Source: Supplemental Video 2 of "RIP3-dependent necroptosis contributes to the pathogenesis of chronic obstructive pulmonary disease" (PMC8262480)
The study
The authors expose mice to cigarette smoke, and lung epithelial cells and organoids to cigarette smoke extract (CSE), use inhibitors and gene knockouts to separate forms of programmed cell death, and test how macrophages respond to the treated cells.

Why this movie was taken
It is one of a pair of live coculture movies that differ in the drug combined with CSE. Here MLE-12 cells (mouse lung epithelial line, red, CellTrace Far Red dye) were treated with CSE plus Z-VAD, a pan-caspase inhibitor; the companion movie uses GSK'872, a RIP3 inhibitor, instead. Mouse bone marrow-derived macrophages (BMDMs, green, CFSE dye) were added. The dyes label whole cells and do not report death. Single panel, fluorescence over a grey transmitted-light-like image. Swept field confocal, 60x objective; the methods give one image every 15 min. No clock or scale bar is visible in the frames supplied; the start time after mixing is not stated.

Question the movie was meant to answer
How do the macrophages interact with the treated epithelial cells, and what becomes of any epithelial material they contact or take up?

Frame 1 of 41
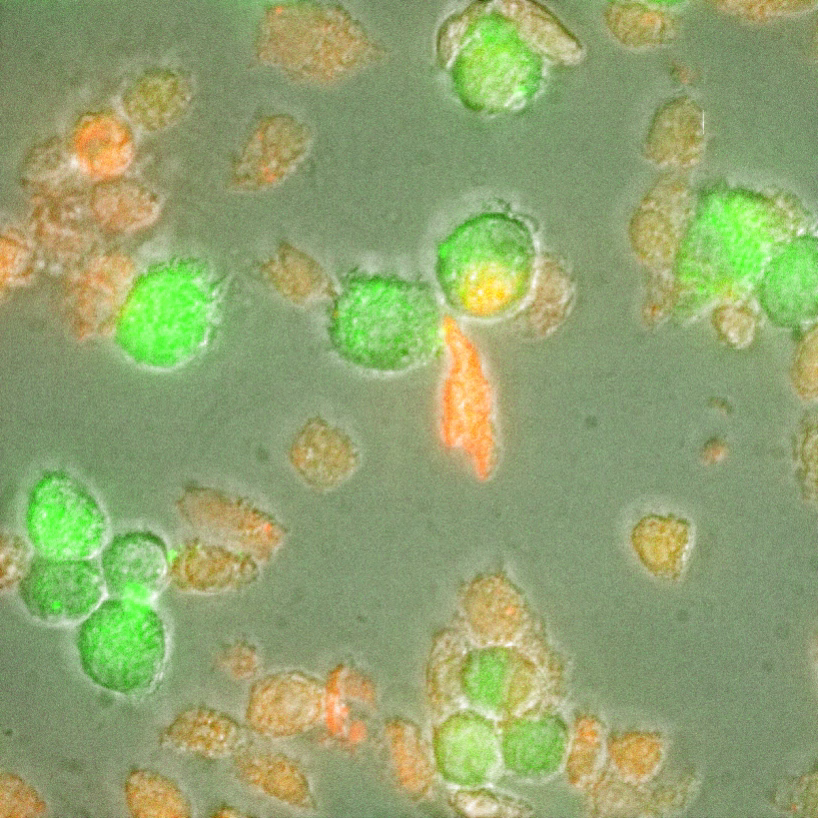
Two cell types meet here: MLE-12 lung epithelial cells, labelled with CellTrace Far Red, and bone marrow-derived macrophages, labelled with CFSE. Macrophages normally clear dying epithelium by efferocytosis: they recognise exposed "eat-me" signals such as phosphatidylserine, wrap actin-driven membrane around the target, and degrade it in a phagosome that fuses with lysosomes. Smoke extract injures the epithelium, and Z-VAD blocks the caspases that drive apoptosis. In other systems, losing caspase-8 activity lets RIPK1 and RIP3 drive necroptosis, in which MLKL ruptures the membrane; the dyes cannot show whether that happens here. The movie tests what macrophages do with epithelium treated this way.

Contact is already established. Most macrophages are round, probably because they have only recently settled, and several press against epithelial cells or each other. Many MLE-12 cells are isolated, compact and granular, and small labelled fragments lie nearby, consistent with injury but not proof of death. One central macrophage holds a rounded Far Red-rich mass within its outline, probably engulfed before filming began, although a cell lying above or below it could overlap in projection. A strongly labelled, tapered MLE-12 cell touches this macrophage and its neighbour at its tip, making it a candidate for the next uptake.

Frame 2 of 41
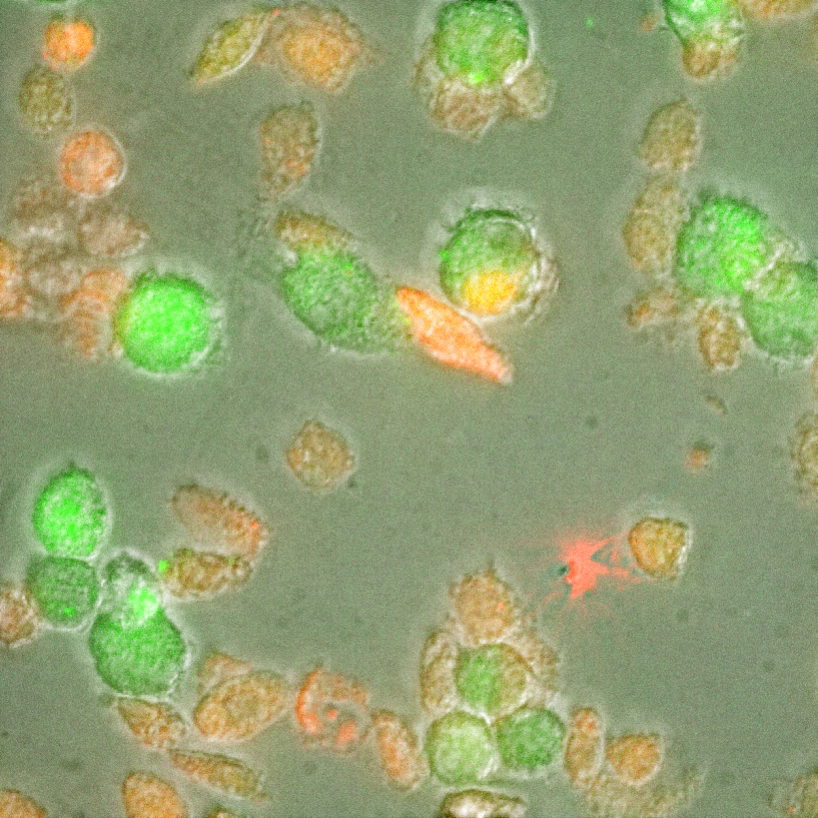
The macrophage left of centre has polarised and is holding its MLE-12 target by the tip, but it has not engulfed it. In about 15 min it changes from round to elongated, shifts away from its macrophage neighbour and spreads a thin margin against the tapered cell. That tip travels with it while the rest of the cell swings round, now lying beside the neighbour. Adhesion must therefore resist pulling, probably by actomyosin traction through bound receptors, although the epithelial cell could be moving itself. Its Far Red signal stays compact, so there is no sign of gross leakage.

The neighbour keeps its Far Red-rich mass in the same part of its body, which favours true internalisation over chance overlap. Elsewhere, Far Red-positive, star-shaped material appears where no cell lay before; it is probably drifted debris or dye aggregate, since no local cell is seen bursting.

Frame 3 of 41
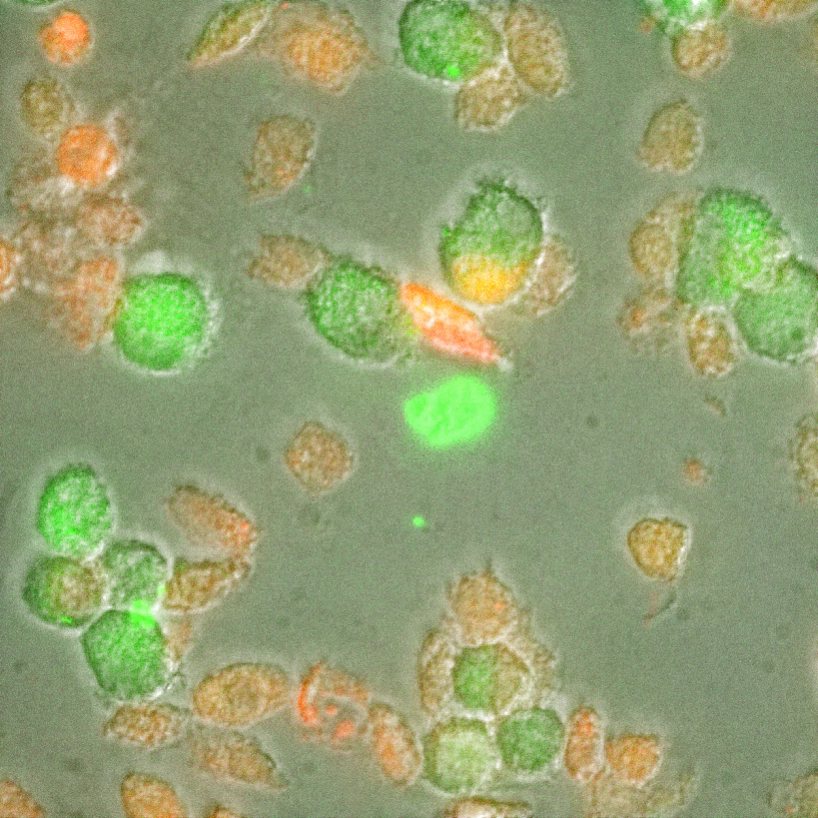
The macrophage left of centre keeps its grip without engulfing. It rounds up again and its body shifts toward the tapered MLE-12 cell, which stays attached at the same tip, slightly shorter but still compact and strongly labelled. Stable adhesion that does not lead to a phagocytic cup could mean that "eat-me" signals are weak, that the cell is still alive, or that it is simply too early; firm anchoring is unlikely, since the target has just swung freely. The neighbour's Far Red-rich mass stays at its lower pole as the cell reshapes, further support for an internalised body, with no clear sign of breakdown.

In the lower-left macrophage cluster there is a new candidate uptake: one macrophage now contains a rounded, CFSE-poor body, while the epithelial cell that lay beside it is gone. Overlap, or drift of that cell out of the field, remains possible.

The star-shaped material has vanished, which fits drifting debris. An intensely CFSE-labelled body appears without a matching transmitted-light outline, probably a floating macrophage or debris rather than a crawling cell.

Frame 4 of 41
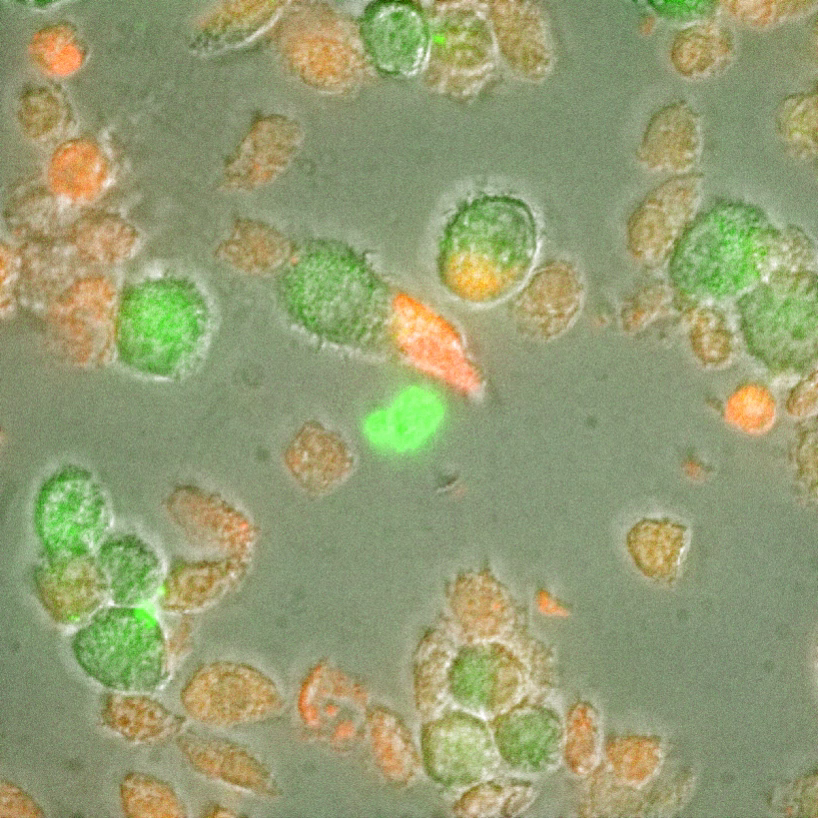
The macrophage left of centre is pulling on its MLE-12 target rather than swallowing it. It elongates and shifts away from the central macrophage. The tapered cell swings and broadens but keeps one end attached, and its Far Red signal stays intense. The bond thus carries load, probably through adhesion receptors linked to cortical actin, without closing a phagocytic cup.

The central macrophage rounds up as the adjoining epithelial cell comes clear of its edge, so that contact was reversible. The Far Red-rich mass stays behind at the same pole, again supporting internalisation.

The candidate uptake in the lower-left cluster is weaker than I suggested: the CFSE-rich crescent around the pale body has largely gone, so an overlapping epithelial cell is at least as likely. The brilliant CFSE body persists near the same place, shifting and becoming more lobed, so it is settling here rather than drifting through. A rounded Far Red-rich cell newly seen beside the right-hand cluster probably drifted in.

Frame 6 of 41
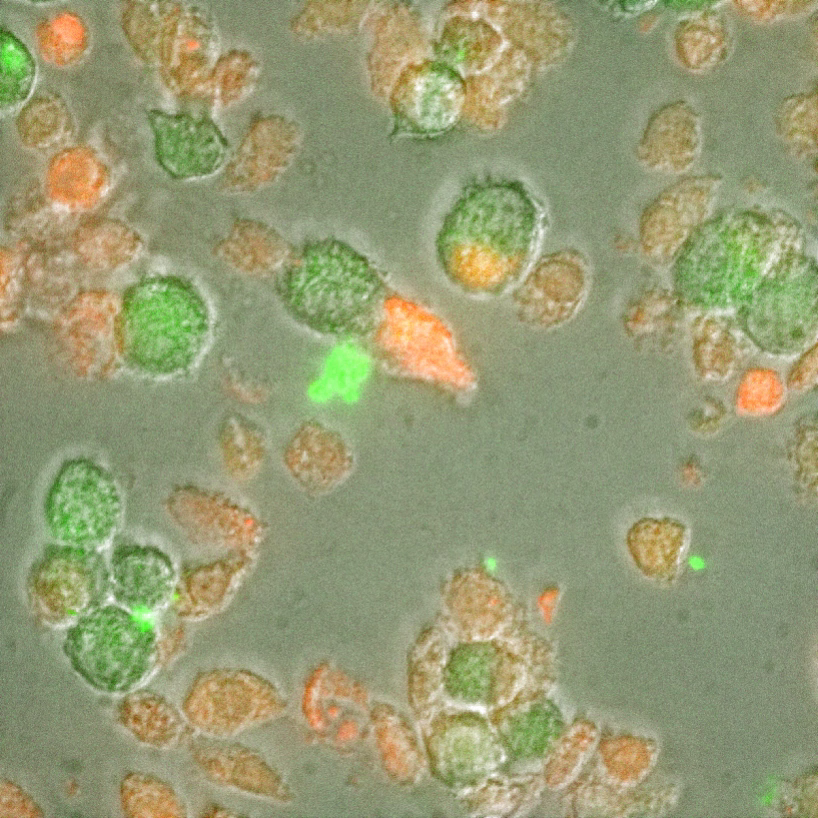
Some macrophages are crawling among the epithelium, while the best-watched contact stays a tether. Over about 30 min, one macrophage enters the upper-left region and moves in beside an MLE-12 cell, changing from a smooth oval to an angular body with pointed corners, probably as actin protrusions and adhesions form. Near the top, another macrophage shifts into the epithelial cluster and extends a pointed process; its pale centre and epithelial-coloured edge could mean partial wrapping or simple overlap.

The macrophage left of centre still holds its tapered MLE-12 target at one end. The target broadens but keeps its concentrated Far Red signal, with no enclosing cup. The brilliant CFSE body moves up to this macrophage's edge and becomes more irregular, suggesting a damaged macrophage or debris.

The central macrophage retains its Far Red-rich mass, with no clear breakdown. In the lower-left cluster, a CFSE rim again surrounds part of the pale body, so uptake there remains open.

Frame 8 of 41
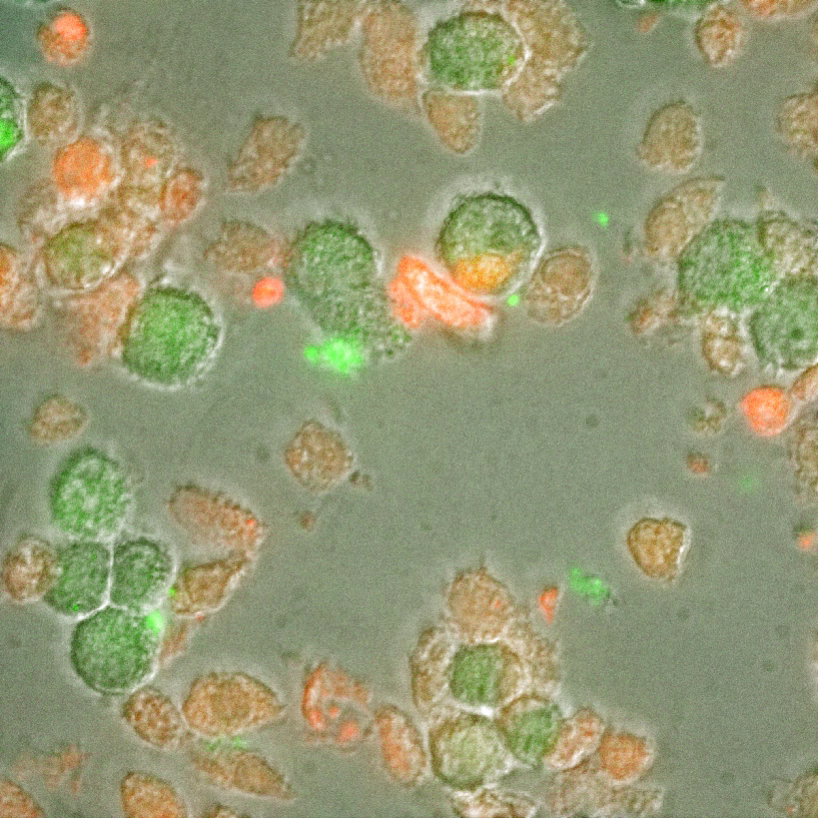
The macrophages are probing and climbing over epithelium more than swallowing it, and the tapered MLE-12 cell is changing partners. Its grip on the macrophage left of centre loosens as it folds or tilts on itself, and it swings until its far side lies against the central macrophage, just beneath the Far Red-rich mass. It stays strongly labelled, and no CFSE-labelled cup surrounds it. The first macrophage keeps a ragged margin near it while stretching into a thinner lobe beside the brilliant CFSE body. That body looks smaller and dimmer, but CFSE is fading in all macrophages, including an isolated one that lost about a fifth in this half hour, so the change need not mean uptake.

Two earlier candidate uptakes now look like overlap. In the lower-left cluster, an intact MLE-12 cell emerges beside an evenly labelled macrophage; near the top, a macrophage and an epithelial cell likewise separate. The upper-left macrophage rounds up and moves into the epithelial cluster, probably crawling over or under its neighbours. Only the central macrophage's mass remains convincingly internal, still bright after this interval.

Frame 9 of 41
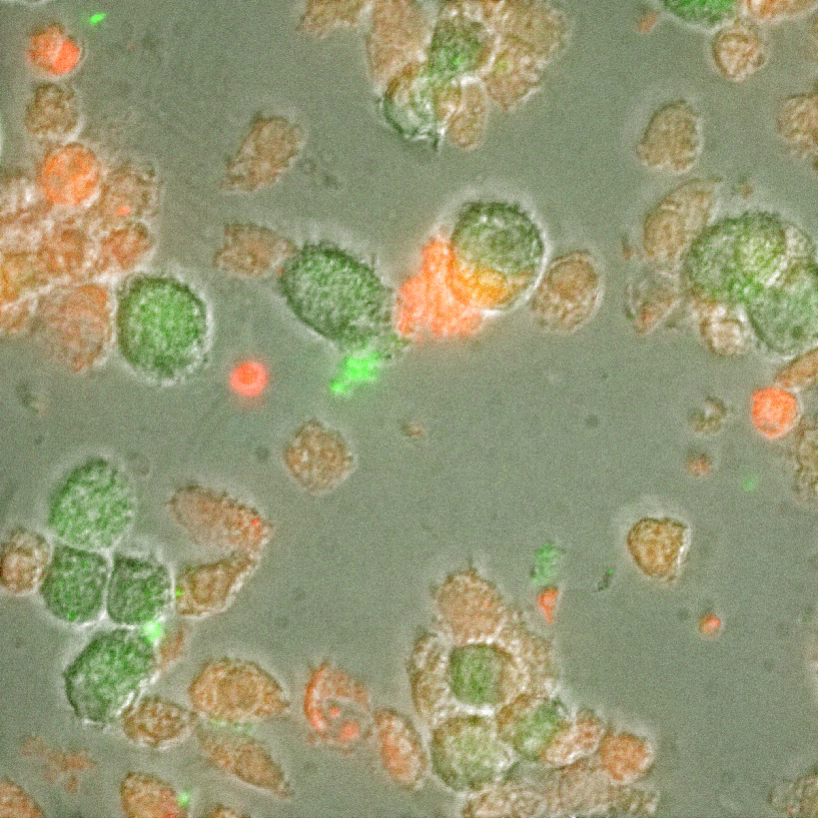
The central macrophage is gaining contact with the tapered MLE-12 cell as that cell loses its shape. Within one interval the target goes from a folded strip to a broad, ragged mass pressed along the macrophage's flank, while still touching the first macrophage on its other side. It could be collapsing, being deformed by the two macrophages, or simply tilting. Its Far Red signal spreads over a wider area but does not disappear, so rupture is not shown. The macrophage's own Far Red-rich mass flattens into a crescent along this contact. Part of that signal may now be overlap with the target, which makes "convincingly internal" less secure.

The first macrophage draws its thin lobe back into a compact oval, probably by actomyosin contraction. The brilliant CFSE body stays outside it and still bright, which weakens partial uptake. A small Far Red body moves away from this macrophage, uncaptured.

At the top, a macrophage narrows between epithelial cells, and a pale body with a CFSE-labelled, pointed edge appears below it: a spreading lobe or a second macrophage.

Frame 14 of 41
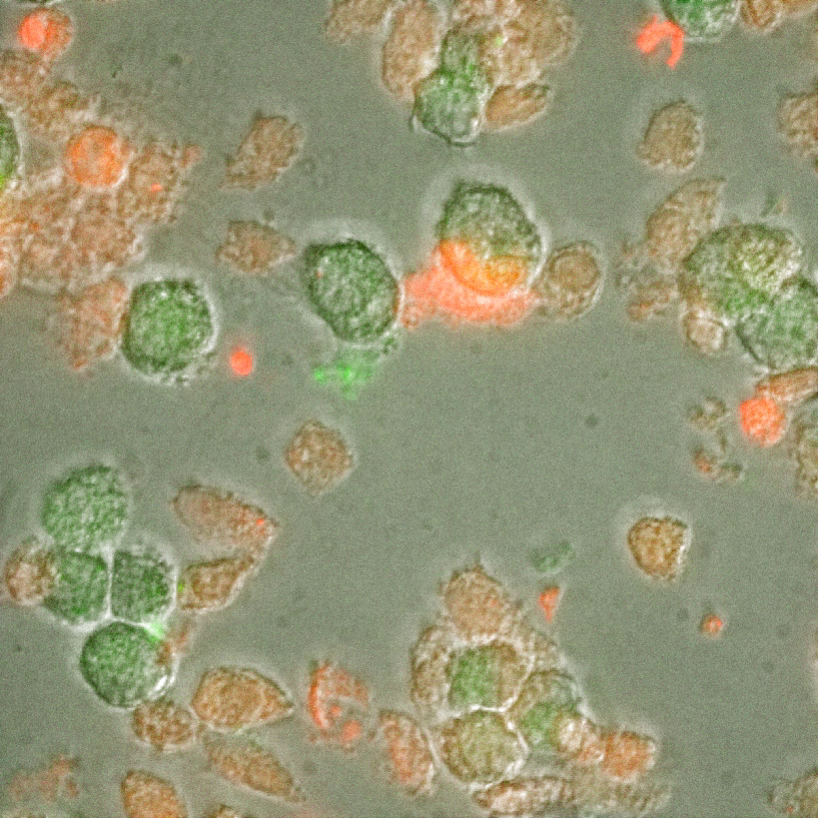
The macrophages are holding the epithelium, and perhaps nibbling at it, without swallowing whole cells. Over about 75 min the tapered MLE-12 cell is drawn out beneath the central macrophage, until it bridges the first macrophage and an epithelial neighbour. It remains outside, with no CFSE-labelled cup around it. The sharply bounded Far Red crescent keeps its place at the macrophage's lower pole while the target deforms beside it, which again favours a separate, internalised body, still without clear breakdown.

The first macrophage pulls away from the epithelial cell on its other side and keeps a small Far Red speck from that contact just inside its outline. The speck travels with the macrophage, so it is probably a bite of membrane and cytoplasm (trogocytosis) or an engulfed fragment, though surface attachment is possible. The CFSE body beside it disperses, still outside; its fading matches the CFSE loss in macrophages generally and is not evidence of digestion.

At the top, the pale body gives way to an evenly labelled macrophage lobe beside a separate epithelial cell, so overlap is likelier than uptake. The upper-left epithelial cluster becomes flatter and its borders less distinct, by spreading or deterioration.

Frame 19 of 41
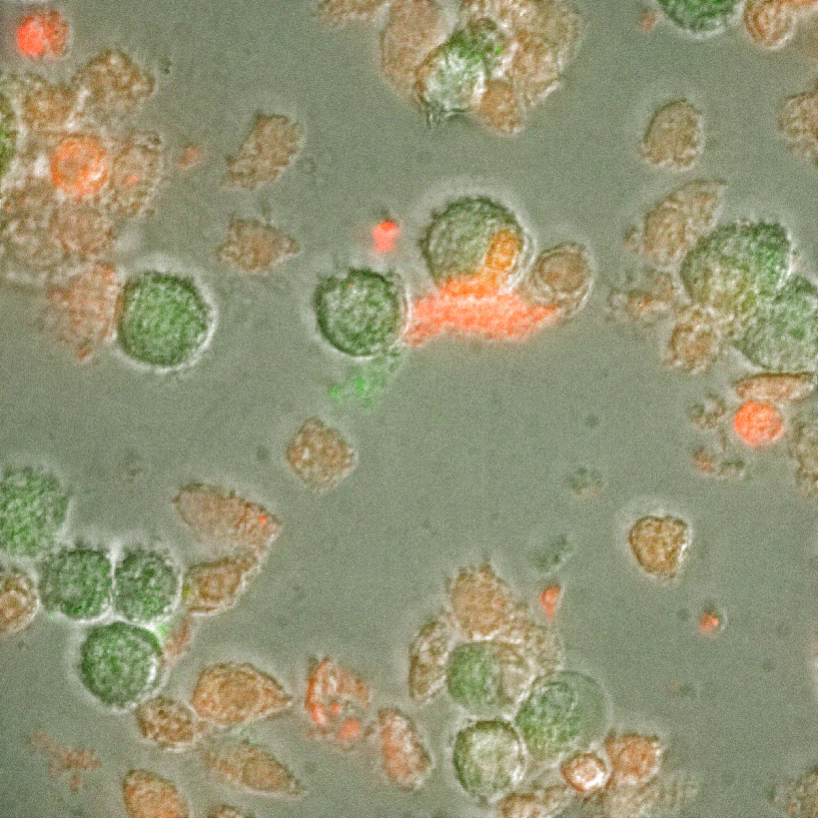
The central macrophage now holds a discrete Far Red body deeper in its cytoplasm, the strongest evidence of uptake so far. Over about 75 min the target first slides over or under the macrophage's lower pole, so the broader polar signal there is at least partly overlap. Late in the interval a rounded, sharply edged body stands out on the side nearest the epithelial neighbour and shifts inward, away from the tapered MLE-12 cell. This fits a phagosome moved by microtubule motors, or a macrophage that is turning. The body may be the old crescent or a fresh bite from the target. Its signal stays strong, so digestion is not shown.

The target remains outside, stretched into a flat bridge. Its end briefly overlaps the first macrophage, then comes clear, so no bite is secured there.

In the lower epithelial-macrophage cluster, a CFSE-labelled cell swells into a smooth, translucent balloon. Membrane blebbing or osmotic swelling, perhaps early lytic injury to the macrophage itself, could explain this, but rupture is not visible.

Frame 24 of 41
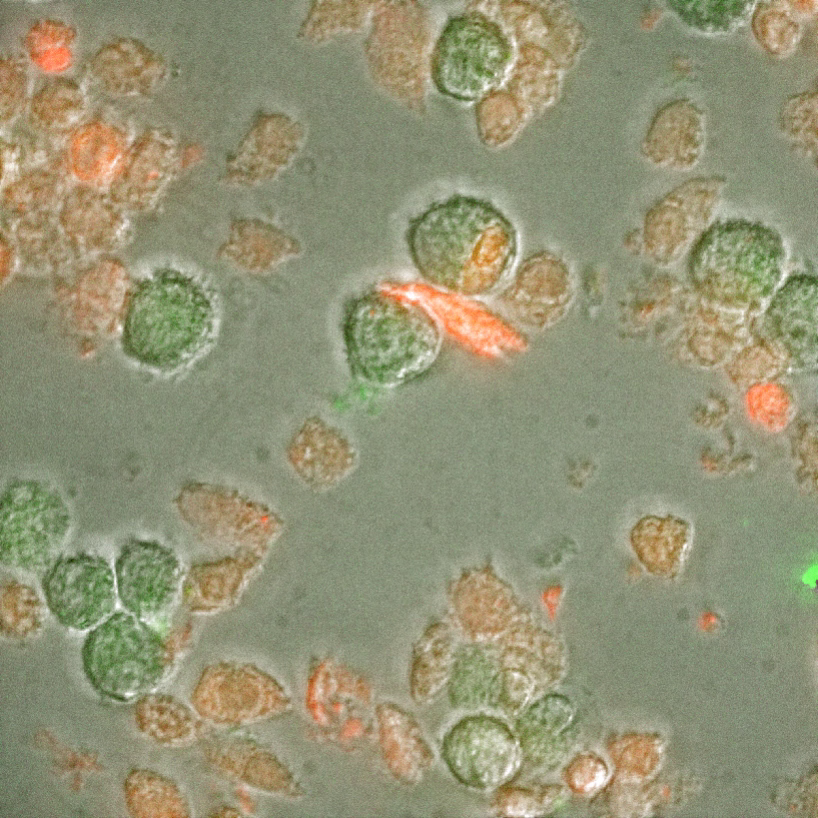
The central macrophage has let go of the tapered MLE-12 cell but kept its own Far Red body, so internalised epithelial material is now well supported. Within the first 30 min the target peels off its flank and narrows from a ragged sheet into a spindle. The body stays inside the macrophage, sharply bounded and separate from the target, and lengthens back toward the lower pole. It has not fragmented or clearly dimmed over 75 min.

The spindle pivots on its tip, still held by the first macrophage, which then moves in until the spindle lies wedged between both macrophages. Its retained dye gives no sign of rupture, although a flat cell seen edge-on would look just as compact. No cup forms.

In the lower cluster, the ballooned macrophage has probably died. Its bulge loses contrast but does not retract: a thin outline stays in place around a body that almost stops changing shape, as a leaky membrane ghost would. The macrophage above it loses its crisp border, and a clear vesicle appears at its edge. No death dye confirms lysis, and protein-bound CFSE can outlast it.

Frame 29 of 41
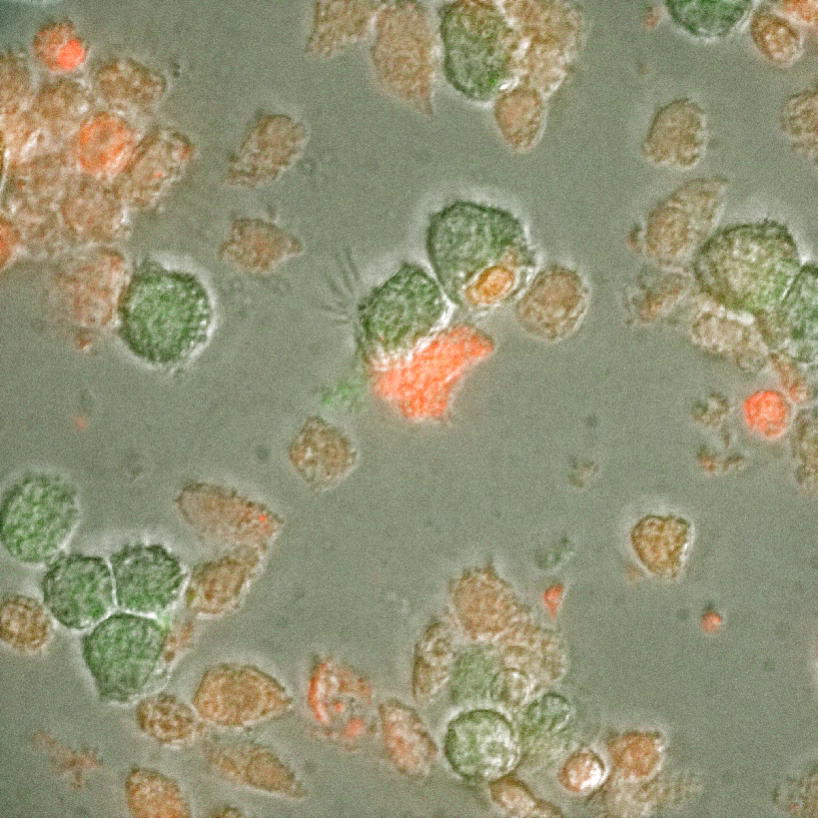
The first macrophage keeps hold of the tapered MLE-12 cell without engulfing it, and the central macrophage has lost the contact again. The target stays a wedged spindle for about 30 min, then unfurls into a broad sheet with pointed corners and sweeps across the first macrophage to its far side. While crossing, its Far Red signal overlaps the macrophage's outline, but it then comes clear, so this was passage over or under rather than uptake. The repeated change between spindle and sheet suggests a flat body that tilts. The two macrophages now meet directly. Fine processes fan out from the first macrophage on the side away from the target, probably actin-filled filopodia, or retraction fibres anchoring it as it shifts.

The central macrophage's Far Red body stays at its lower pole and becomes a shorter oval in a clear-edged compartment, probably a phagosome. Its projected area and total Far Red signal fall by roughly a third, while free epithelial cells fade only slightly. It remains whole and bright for its size. Compaction with some digestion would explain this; so would part of it tilting out of focus.

In the lower cluster, the ballooned macrophage stays motionless inside its faint outline, which strengthens the case for lysis.

